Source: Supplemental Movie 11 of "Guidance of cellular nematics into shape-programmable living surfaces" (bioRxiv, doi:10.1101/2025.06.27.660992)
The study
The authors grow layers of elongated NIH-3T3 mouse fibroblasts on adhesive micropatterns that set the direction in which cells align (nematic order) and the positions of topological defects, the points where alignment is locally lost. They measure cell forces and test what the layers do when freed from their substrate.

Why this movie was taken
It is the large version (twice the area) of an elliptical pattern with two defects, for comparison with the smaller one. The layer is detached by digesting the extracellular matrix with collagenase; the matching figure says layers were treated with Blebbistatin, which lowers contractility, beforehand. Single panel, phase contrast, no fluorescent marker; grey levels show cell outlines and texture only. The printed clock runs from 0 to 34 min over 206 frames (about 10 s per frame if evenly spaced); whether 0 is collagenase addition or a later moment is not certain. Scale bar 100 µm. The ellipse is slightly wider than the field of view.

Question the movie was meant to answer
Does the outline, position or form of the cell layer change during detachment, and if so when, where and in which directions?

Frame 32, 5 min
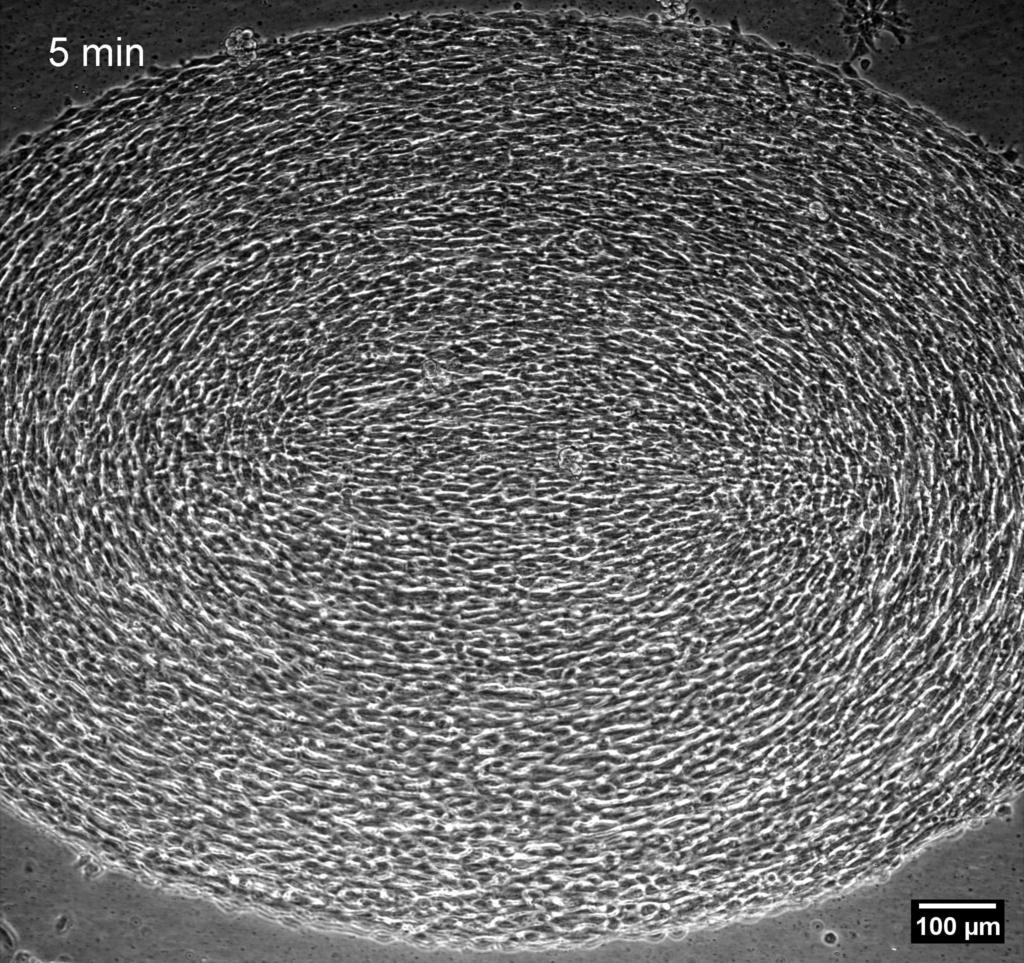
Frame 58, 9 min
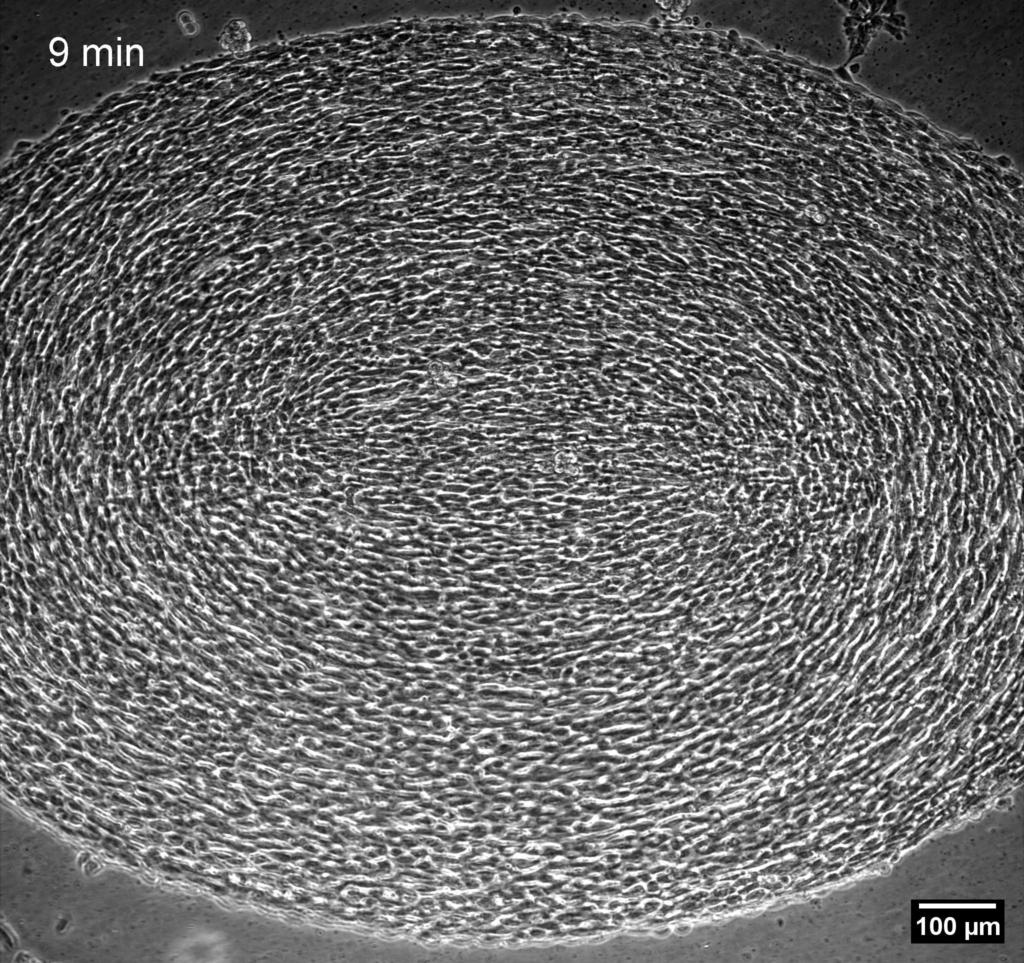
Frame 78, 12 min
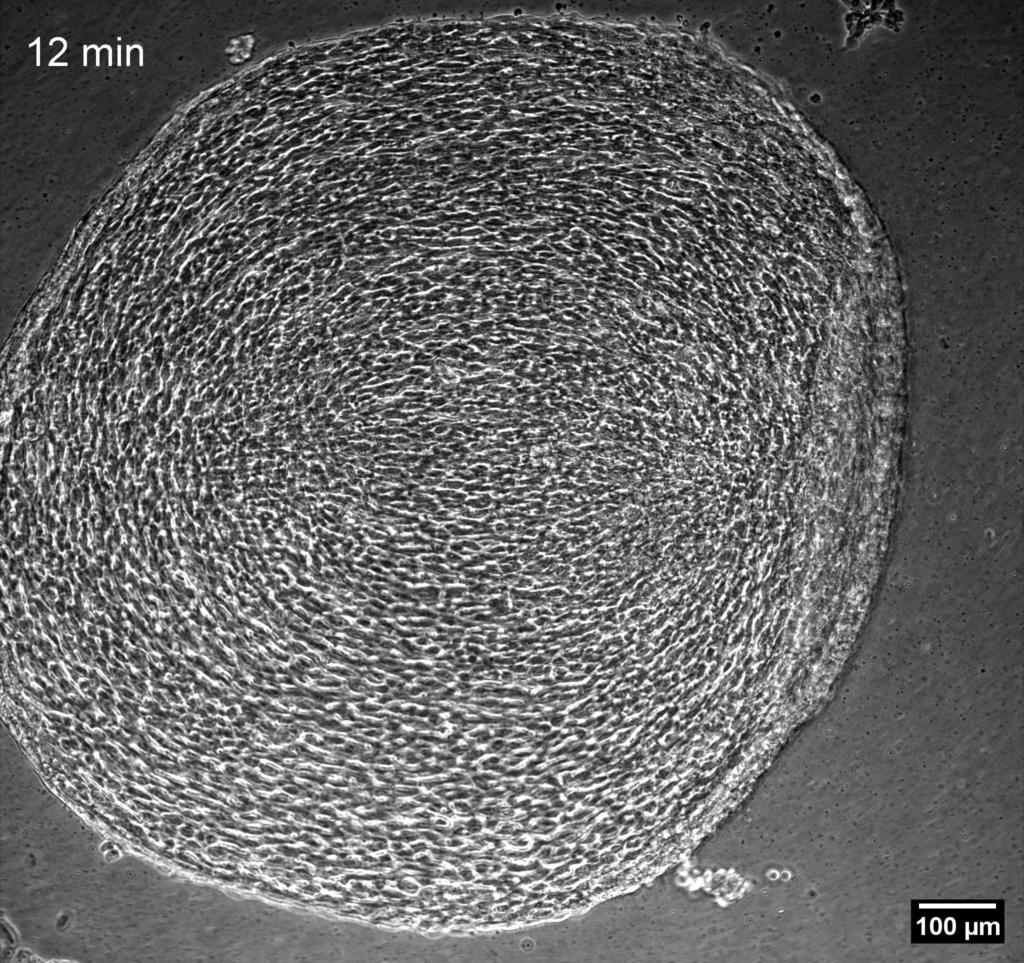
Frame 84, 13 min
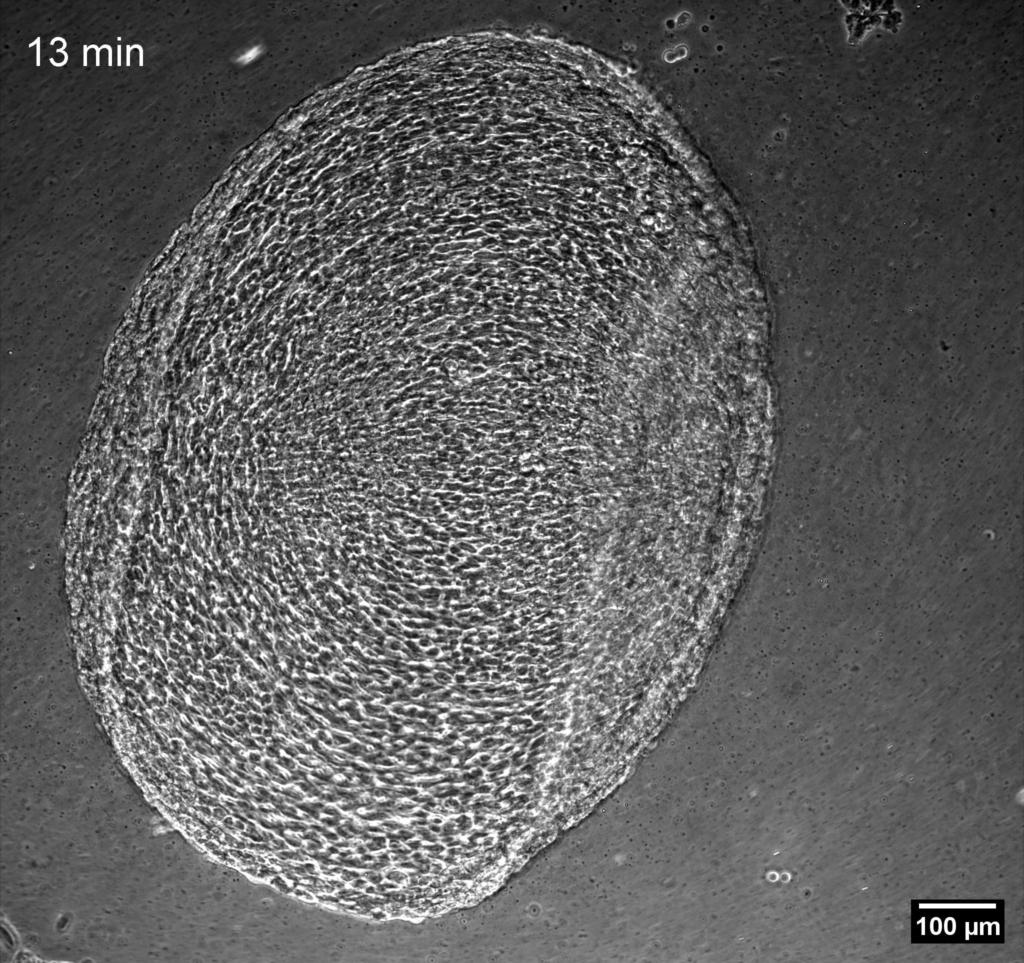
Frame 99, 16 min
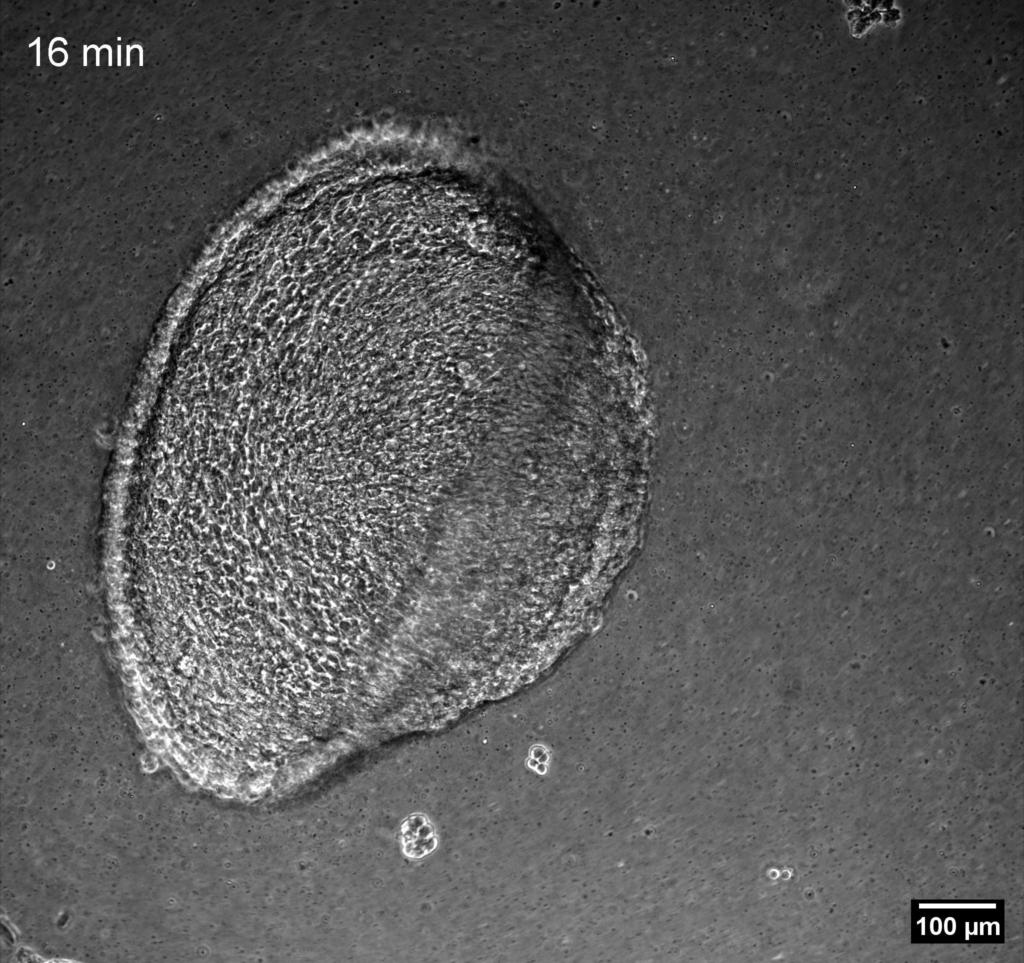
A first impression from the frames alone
Release looks like accelerating creep that starts at a defect and then spreads to the edge. Frames: inward travel at this defect is about 24 µm by 9 min and about 62 µm by 11 min. The end beyond it then enters view within about a minute, and the opposite end follows about 1.5 min later. The margin does not peel first. Inference: this resembles delayed adhesive failure, with slow creep, acceleration and then rupture, nucleated where nematic order concentrates force imbalance. That would make a topological defect the initiation site of detachment and not only of flow. Locally faster digestion is an alternative.

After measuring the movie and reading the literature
Slow defect-centred creep precedes sudden, lopsided layer release
In one large fibroblast sheet, tissue around both alignment defects crept inward at a few micrometres per minute for about seven minutes before the right side alone sped up and let go, but parts of the visible edge crept too and the right tip was out of view, so the movie does not show that detachment begins at a defect.

The claim that detachment started at the defect cannot be settled from these files: it needs basal imaging, a view of both tips and repeats, none of which exist here, and the comparison counts lean against it. What follows is one large sheet and one release.

A confluent sheet of aligned fibroblasts pulls along its cell axes, and in two-defect ellipses most of that pull reaches the substrate near the two +1/2 defects (source Fig. S9). I tracked 440 patches through frames 1-79 and subtracted stage jitter. The reader's numbers hold: the right defect moved 24 um inward by 9 min and about 70 um by 11 min. Both defects first moved outward about 6 um, reversed at about 2 min, then crept inward, 3-4 um/min on the right and 2-3 on the left, for about seven minutes. Only in the last 2.5 min did the right side speed up, to 58 um/min, while the left waited until about frame 72. Just head-side of the right defect, motion turned fast one frame before the flank and four before the lower-right margin; the flank stayed stretched until frame 71. So within view the defect region leads the fast phase, narrowly.

'The margin does not peel first' is not supported. The lower-right edge crept from early on, 20 um by frame 58, and the lower-left edge crept about 12 um. The right tip lies roughly 200 um or more outside the image (inferred).

Five other movies hold eight sheets. Defect-centred motion at the first resolvable step appears in one (S15), beside stronger motion at its left margin; the largest motion is at or near the rim in seven, and S19 is too coarse. In S17 a defect at the edge stays tethered while neighbouring rim retracts. Rim-largest motion alone does not prove edge peeling, because a free contracting sheet also moves most at its rim. None of the five records a slow phase.

The best account is contraction, organised by defects, against gradually weakened anchorage, with uneven digestion or matrix perhaps choosing the side. That cause is inferred. Defect creep alone did not choose the side, since the left defect crept similarly. Fits do not establish critical acceleration; they disagree between sites.

The source says contraction is 'initiated by topological defects' retraction', plots defect-centred velocity after detachment (Fig. 1G) and a slow-then-sharp change after collagenase (Fig. S8). Related fibroblast sheets peel from their edges (PMC13274700). Left as new, in the parts read, is the timed creep before release and its edge partners: a detail, not a mechanism.

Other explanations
1. Edge peel first, at the lower-right or hidden right tip. For: early lower-right edge creep; rim moves most in 7 of 8 comparison sheets; the tip is in view by about frame 75, needing over 200 um of travel while tissue at x=985 moved about 120-140 um. Against: the flank is tensile to frame 71 and the defect's fast phase is earlier; and a sheet that is free everywhere also moves most at its rim, so rim-largest motion does not prove rim-first detachment. About 0.4. 
2. Uneven digestion or matrix choosing the right side. For: similar creep at both defects, fast phase on one; the left end leads in S9 and S15. Untested; compatible with the main account; about 0.6 as the reason for the side. 
3. Delayed adhesive failure with critical acceleration at the defect (the reader's). For: slow-to-fast shape; power-law fits are slightly better than linear plus exponential at the lower-right margin to frame 70 (0.65 v 0.83 um rms) and right flank to frame 66 (0.34 v 0.40). Against: linear plus exponential is better at the right defect (0.31 v 0.89 to frame 70), power exponents are unstable (0 to 10.8), creep is steady for about 7 min. The fits do not decide. About 0.15. 
4. Drift, focus or contrast artefact. Rejected: jitter small, controls nearly still, the two defects move in opposite directions. Under 0.02. 
5. Elastic substrate recoil. Right direction for the initial outward 6 um (Movie S3 and Fig. S3 captions), wrong for inward creep; the substrate of this dish was not established.

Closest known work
Nearest: the source preprint 10.1101/2025.06.27.660992 (opened): same movie, says contraction starts with defect retraction; left as new is only the timed creep at both defects before release, its edge partners and the one-sided fast phase, in one sheet. 
PMC13274700, Actuation of Cell Layers in Three Dimensions (opened, passages): same NIH-3T3 nematic sheets, some with defect patterns, anisotropic contraction on detachment; sheets peel 'starting from the edges', perimeter cut by scalpel rather than enzyme. It favours the edge rival. 
PMC13469578, multi-phase field model of hole formation (opened, passages): pairs of +1/2 defects and hole nucleation; rupture within a simulated layer, not detachment from a substrate. 
PMC10112887 (abstract opening only): defects and single-cell extrusion. PMC3167843 (abstract opening only): tension-driven retraction after enzymatic cleavage in an epithelial sheet. 
Four searches returned no paper on detachment nucleated at a nematic defect; that is a limited search.

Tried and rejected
Stage drift as the source: small and subtracted. Critical, finite-time acceleration: fits disagree between sites and end frames, exponents unstable, no claim made. Outline fit for the hidden tip: poorly constrained (366 v about 200 um). Automatic right-margin tracking after entry: noisy, used only for approximate entry. Edge detection at x=1000 caught the scale bar and isolated values elsewhere are outliers (x=800 frame 46, x=850 frame 10); discarded. Large steps between frames in S9, S17, S19: map used only for location, not speed; S19 cannot be ordered. S21 was up-sampled (about one new image per three frames), so frames 1 to 5 hold one real step. Rim-largest displacement as proof of edge peel: rejected, since free contraction also gives it. Movie S4 was not opened within the five-movie limit.

